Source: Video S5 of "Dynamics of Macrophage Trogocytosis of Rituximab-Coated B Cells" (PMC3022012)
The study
The authors use live microscopy and flow cytometry to study trogocytosis, the removal of surface molecules from one cell by another. They pair RAW264.7 cells (RAW, an adherent mouse macrophage line) with Ramos cells (a human B lymphoma line) coated with rituximab, an antibody against the surface protein CD20, and ask what each cell type contributes.

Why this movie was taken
It is part of the basic description of live encounters between the two cell types; no inhibitor treatment is mentioned. Green is Alexa Fluor 488-labelled rituximab, put on the Ramos cells before mixing. Grey is the transmitted-light image, showing all cells. Red asterisks mark RAW cells; a red arrow marks one Ramos cell. Single panel, 37°C, one image every 30 s for 30 min (60 frames), taken 30 min after the Ramos cells were added. Played at 15 frames per second. Scale bar (red) 10 µm. The exact microscope used for this movie is not stated.

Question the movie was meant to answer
How do the coated Ramos cells and the RAW cells behave when together, and where is the rituximab signal on or in each cell over time?

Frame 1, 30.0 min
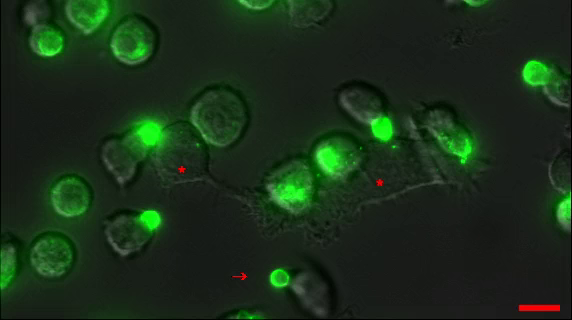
Rituximab holds these two cell types together: its Fab arms bind CD20 on the Ramos B cells, while its Fc tails are available to Fcγ receptors on the RAW macrophages. In other work, clustered Fcγ receptors signal through Src-family and Syk kinases to actin, so a macrophage can engulf a whole target or nibble off antibody, CD20 and membrane, which is trogocytosis. The movie asks where rituximab goes during these contacts. Because only the antibody is labelled, it cannot by itself show CD20 moving.

Thirty minutes after mixing, the Ramos cells are already in different states. Some remain round, with rituximab spread around their surface. Others have polarized, concentrating it in a bright cap or bulb at one end and leaving a dim body. The arrowed cell's bulb has a bright rim, as expected for labelled membrane around a protrusion. Its cap has no visible macrophage contact now, so contact may not be needed to maintain it, though an earlier encounter cannot be excluded.

The spread, ruffled RAW cells touch several Ramos cells, and some caps face them, including one against the left marked macrophage. Small rituximab spots over the RAW cells are probably material already taken, but one frame cannot show whether they are internalized or surface-bound.

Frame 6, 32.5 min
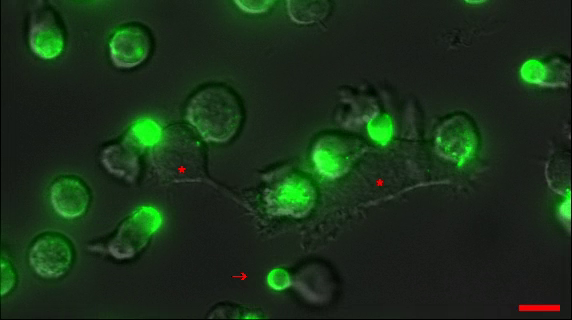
The capped Ramos cells behave like polarized, motile lymphocytes: their rituximab-poor ends remodel within a minute or so while the rituximab-rich ends stay comparatively fixed. The unattached capped cell below the left macrophage elongates and pushes irregular protrusions out opposite its cap, and its narrow bulb broadens into the body. The cell above the right macrophage changes from a smooth oval to a ruffled body, yet its cap stays against the macrophage edge. This arrangement suggests that the cap sits at a uropod, the rear pole where, in T cells, ERM proteins help gather surface proteins into a cap (PMC3619129). Actin-driven protrusion at the dim front is likely but unlabelled here.

The arrowed cell's body swings and rounds up while its bulb persists without visible macrophage contact and swells from about 4.8 to 5.7 µm across, so this rear pole is not a fixed structure. At the right macrophage's far end, a Ramos cell rounds up but keeps bright rituximab at the contact, consistent with Fcγ receptor tethering. A spot beside the neighbouring cap disappears, but whether it merged, moved or left focus is unclear; no new transfer is evident.

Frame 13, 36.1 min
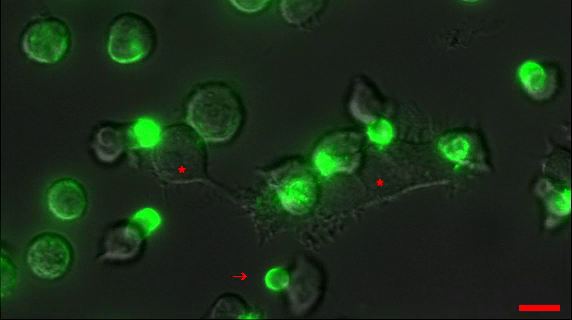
The Ramos cell at the far end of the right macrophage now polarizes again, showing a cap form while in contact. At 33 to 34 min rituximab covers its round surface as scattered patches. A dim, pointed protrusion then pushes out on the side away from the macrophage, and within two minutes the label gathers into a compact, bright, ring-like patch toward the macrophage. Cortical flow probably sweeps antibody-crosslinked CD20 rearward, away from the new front. The small bright spot at the contact separates from the cell's main label but stays in place over the macrophage edge. It may be held by Fcγ receptors, a candidate for transfer, though a thin membrane tether could still join it to the Ramos cell. A second small spot appears at about 33 min just beneath the cap of the neighbouring cell, on the macrophage side, and stays there.

The unattached cell below the left macrophage shortens, and its cap narrows back into a bulb, so this shape is reversible. The upper-left cell loses its obvious cap as it rounds up, through either dispersal or rotation. The arrowed cell keeps its bulb.

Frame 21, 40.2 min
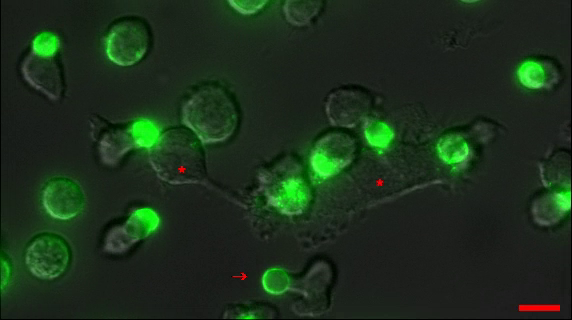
A Ramos cell can cap rituximab, lose the cap and cap again without visible macrophage contact. The upper-left cell that lost its cap carries patchy label across its rounded body until about 38 min, when a dim protrusion emerges. Within roughly the next minute the antibody gathers into a compact cap opposite it, leaving a rituximab-poor, tapered body. The new front points the opposite way from the dim body it had at the start, so its polarity appears to have reversed; a rounded cell seems free to choose a new axis. Front extension before capping fits cortical flow sweeping crosslinked CD20 toward a uropod, although an earlier contact could have primed the cell. Its neighbour only starts this program: it becomes pear-shaped with label toward one end, then rounds up as label spreads back around its rim, so early polarization is reversible.

The arrowed cell draws out a thin neck between its bright-rimmed bulb and branching body, probably because the front pulls against a rear that stays put. From about 38 min its bulb swells, from 6 to 7 µm across by 40 min, perhaps because contraction of the body pushes cytoplasm through the neck. At the right macrophage, attached cells also reshape while their caps stay in place. Small rituximab spots persist beside two caps, on the macrophage side; these are candidates for transfer, but internalization is not shown.

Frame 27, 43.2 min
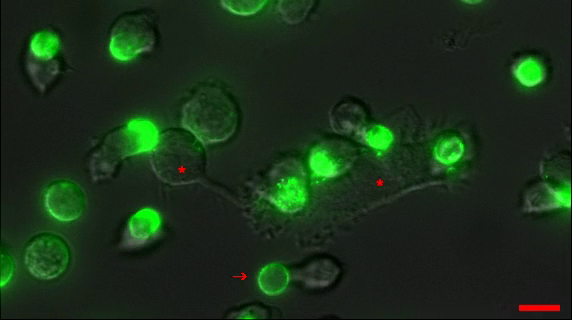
The upper-left Ramos cell that earlier abandoned polarization now completes it, still without visible macrophage contact. Its rituximab shifts to one side by about 41 min, before a clear dim front appears opposite, then compacts into a cap beneath a ruffled, rituximab-poor end. Because label asymmetry is visible at least as early as the protrusion, front extension need not come first; cortical contraction and flow may break symmetry, with crosslinked CD20 carried along.

The arrowed cell's labelled bulb swells from about 7 to 8.4 µm as its branched front collapses into a compact body at the end of the neck, and its rim dims as it grows. The cell is probably moving cytoplasm rearward, so much the same rituximab is spread over more membrane; the cap is loosening rather than simply persisting.

The Ramos cell held at the left macrophage resolves a forked front: the finely branched lobe withdraws while the other persists, probably because competing protrusions share actin and membrane tension. Its cap stays at the contact, but label grades into the widening neck, so the boundary is not a fixed barrier. At the right macrophage's far end, the protrusion retracts while the rituximab-rich pole stays anchored. Spots beside the caps persist, without clear new transfer.

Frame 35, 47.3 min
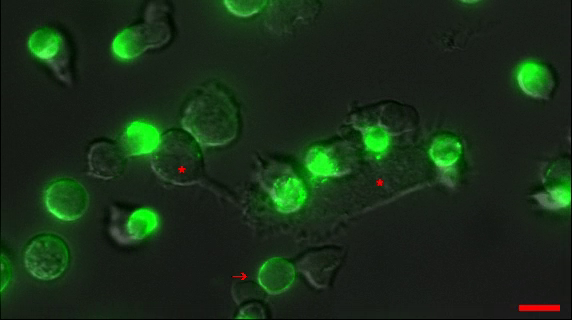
The Ramos cells keep rebuilding their rituximab-poor fronts while their capped poles stay put. At the left macrophage, the ragged front of the attached cell rounds into a smooth lobe by about 45 min, and a waist tightens between it and the cap. Actomyosin contraction probably pinches this waist, and label in the neck shortens toward the contact. Small spots lie just inside the macrophage's outline near the cap, but whether they are internalized is unresolved.

The cell at the right macrophage's far end redirects its dim protrusion from the outer side to below its cap, so an anchored rear does not fix the direction of the front. Its neighbour splits its round front into several lobes, then broadens it while its cap and adjacent spot remain.

Without visible macrophage contact, the most recently capped upper-left cell draws out a long, dim front. The arrowed cell's bulb swells further, from about 8.4 to 9.7 µm across, and its rim dims again; cytoplasm probably keeps moving rearward while the antibody spreads over a larger surface.

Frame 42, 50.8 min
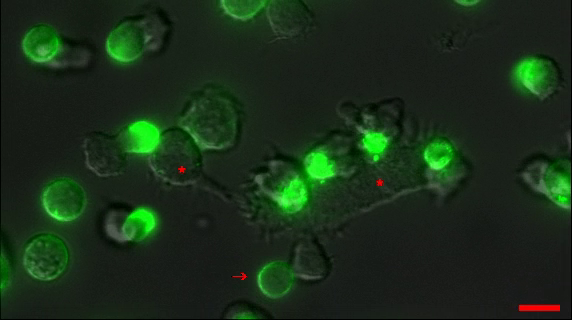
The capped Ramos cells keep antibody-rich rear poles while their fronts turn. At the right macrophage's far end, the attached cell sweeps its dim protrusion outward and broadens it into a ruffled, fan-like front, while its ring of rituximab tightens into a patch about 15% smaller over the macrophage edge. The labelled pole also creeps about 1 µm toward the macrophage's centre, so it is held but not immobile; the macrophage may be drawing it in. Cortical contraction probably concentrates crosslinked CD20 there, though changing focus could contribute. Its neighbour breaks a smooth front into rounded lobes, perhaps pressure-driven blebs, while the small spot beneath its cap persists on the macrophage side without clear further transfer.

The arrowed cell swings its dim body toward that macrophage and compacts into a pear whose tip nears or touches its lower edge. This front carries little rituximab, so it may engage Fcγ receptors weakly; the bulb remains outside the contact and has stopped swelling, at about 9.6 µm. Another Ramos cell's dim body touches the bulb around 48 min and withdraws.

Away from visible macrophage contact, the isolated cell at far right gathers label opposite a newly ruffled edge. An upper-left cell's compact cap expands into a rounder, rim-labelled bulb, so cap tightness remains adjustable.

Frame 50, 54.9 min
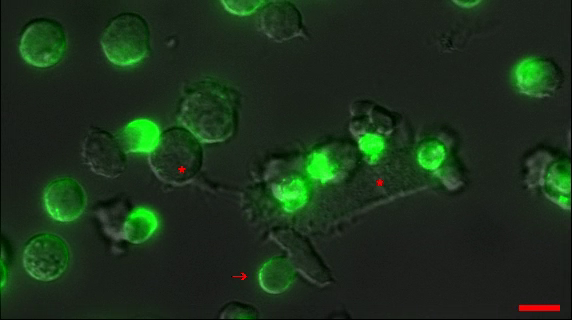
Two unattached Ramos cells at upper left lose polarity, showing that even a completed cap is reversible. The right one withdraws its dim front and is nearly round by 52.4 min; the left follows by about 54.4 min, and rituximab then extends around both bodies. Relaxed actomyosin flow probably lets CD20-antibody complexes spread back as the uropod opens, so crosslinking does not lock them in place. Caps on the right macrophage persist, perhaps stabilized by Fcγ receptors, but the unattached cell below the left macrophage also keeps its cap while spreading a ragged front.

The small spot beneath one attached cap joins it through a short labelled stalk by 52.4 min and stays connected. This weakens the earlier reading of completed transfer: the spot may be tethered Ramos membrane, although merging by overlap is possible.

The arrowed cell's dim body stretches into a rod, with one end at the macrophage edge and the other extending away; its bulb stays outside that contact, without visible antibody transfer.

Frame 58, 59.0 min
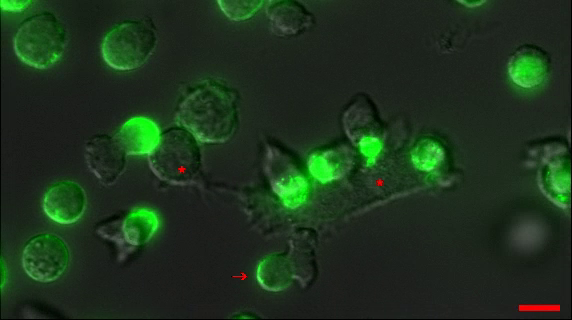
The attached Ramos cells keep reshaping over poles that stay on the macrophage. The cell at the right macrophage's far end shrinks its dim front, and from about 58 min its compact rituximab ring turns patchier and widens modestly, by roughly a tenth in area since 55 min. Relaxed cortical tension may let antibody-bound CD20 spread a little, but tilt or focus could do the same, so this says little about whether Fcγ receptors stabilize caps. Beside this cap, a faintly labelled hollow ring about 3 µm across becomes clear over the macrophage edge by 58 min. It could be a piece of Ramos membrane being taken up, or a bleb still attached to the Ramos cell.

Other attached cells polarize further. The leftmost cell on this macrophage extends a pointed, rituximab-poor front away from the contact while its label stays on the macrophage. The stalk-bearing cell's lobes give way to one smooth front, and its labelled stalk remains continuous with the cap, so trogocytic release is still not shown. On the left macrophage, a few small spots line the margin just inside its outline, near the attached cap.

The arrowed cell's rod-like body pivots about its end at the macrophage edge and shortens, suggesting adhesion there, while its antibody-rich bulb remains outside the contact. At upper left, the recently rounded cells reshape without re-forming compact caps.

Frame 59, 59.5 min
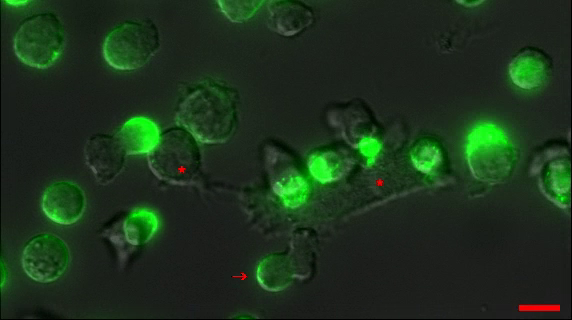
A Ramos cell arrives between the right macrophage and the far-right cell with its rituximab already capped. It was probably floating and settled into focus: at 59.0 min an out-of-focus body lies about 23 µm away in a diffuse haze of label, and both are gone at 59.5 min, although that distance and a single 30 s step cannot prove they are the same cell. The cap covers one pole, and the dim body carries a small, thin protrusion at the other, the same polarity seen in the attached cells. This cell must have polarized before it came into view, so firm adhesion here was not needed to keep its cap; earlier contact with a macrophage cannot be excluded.

The stalk-bearing cell on the right macrophage pushes a new lobe sideways from its smooth front within this interval, too fast for much besides actin protrusion or pressure-driven blebbing, while its cap and labelled stalk stay put. The far-end cell's label is still patchy but covers about a sixth less area than 30 s before, brightest toward the macrophage; its spreading was therefore brief, or partly a change of focus or tilt. The faint labelled ring beside it remains. The arrowed cell holds its bulb outside the contact, and no completed transfer is visible.

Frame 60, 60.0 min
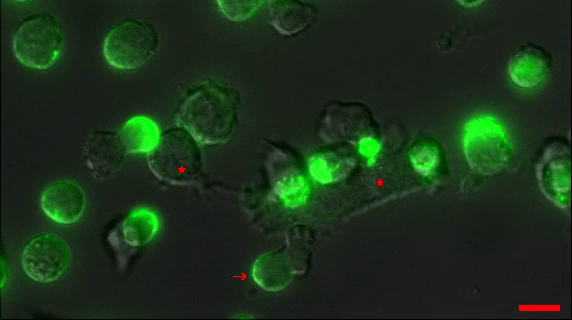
The newly arrived Ramos cell stays polarized while it settles. Its body shifts about 1.5 to 2 µm, mostly in the direction of its own cap and only about 0.5 µm toward the right macrophage, which it does not clearly reach. A crawling lymphocyte would normally lead with its dim front, so settling, drift or rolling explains this better than migration. Its small, rituximab-poor protrusion swells into a rounder lobe. The cap still covers the opposite pole, but label reaches further along one side, so its boundary is not sharp; rolling or a focus change could explain this as well as flow of antibody-bound CD20.

On the macrophage, the stalk-bearing cell's separate lobes become one broad, rounded front within 30 s, while its cap and labelled stalk hold still. Its leftmost neighbour's pointed front turns ragged over a fixed cap. Fast actin remodelling or blebbing at the front, against a stable rear, probably underlies both.

The arrowed cell keeps its bulb outside the contact. The movie thus ends with most rituximab still on Ramos cells, often at their rear poles; the small spots on the macrophages remain candidates for trogocytosis, with completed transfer unproven.

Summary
Rituximab links CD20 on Ramos cells to Fcγ receptors on RAW cells, which in other work drives trogocytosis or engulfment. At 30 min the Ramos cells were already mixed: some round with label around the surface, others with label capped at one pole. Polarized cells kept remodelling their rituximab-poor ends while their caps stayed comparatively fixed, as at a lymphocyte uropod. Actomyosin flow probably gathers antibody-crosslinked CD20 there.

Caps formed on a Ramos cell at the right macrophage's far end (about 34–36 min) and on two upper-left cells without visible macrophage contact (about 38–39 and 41–43 min). One of these had lost an earlier cap and re-formed it with its front facing the opposite way. Caps were reversible: both upper-left cells rounded up and their label spread by 52.4–54.4 min. The far-end cell's label widened only modestly near 59 min and narrowed again by 59.5 min; its labelled pole crept about 5 µm inward over the macrophage by 52 min. The arrowed cell's bulb swelled and dimmed, and its front reached the right macrophage's edge around 51 min and remained there. The RAW cells stayed largely in place, and neither marked one visibly engulfed a whole Ramos cell.

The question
The movie answers the behaviour question clearly and the transfer question only partly. Ramos cells stay attached for many minutes and actively reshape. Most rituximab remains on them, around round cells or concentrated at one pole, often but not always facing a macrophage (30.0, 40.2 and 47.3 min). The arrowed cell's bulb stays outside its macrophage contact (59.0 and 60.0 min). RAW cells carry only small spots, beside some caps and just inside the left macrophage's margin, and a faint labelled ring lies beside the far-end cap from about 58 min. One spot appears joined to its cap by a labelled stalk from 52.4 min, so it may still be Ramos membrane. In a companion movie of the same study, clusters of label come away from a Ramos cell into macrophages within 30 min; nothing that extensive happens here. Single-plane images with antibody-only label cannot show completed transfer, internalization or CD20 itself, and the first 30 min are missing.

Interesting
First, an antibody-rich bulb swells while the dim body shrinks. The arrowed cell's doubles in diameter, from about 4.8 µm at 30.0 min to 9.7 µm at 47.3 min, then stays near that size. Its rim dims as it grows while overall label in the field stays steady, so the antibody probably spreads over more membrane. The upper-left caps also expanded as their fronts withdrew, so this may be how a polarized cell unwinds. Cytoplasm may be pushed rearward, with membrane unfolding or being added. The growth is clear; the cause is a guess. Blebbistatin, with volume and membrane imaging, would test it.

Second, caps form and dissolve without visible macrophage contact. Antibody crosslinking plus intrinsic polarity may suffice; in a companion movie a Ramos cell with no macrophage in view also polarizes and rounds up repeatedly. I am confident of the reversibility, less of independence, since earlier contacts were not filmed. Ramos cells alone, with rituximab or labelled anti-CD20 Fab, plus F-actin, myosin and ezrin reporters, would test it.

Third, the arrowed cell's rituximab-poor front holds a macrophage edge while its bulb stays free. Adhesion there may use integrins or very little antibody; I am moderately sure it attaches, not how. Fcγ receptor or integrin blockade, with confocal imaging of the contact, would separate these.

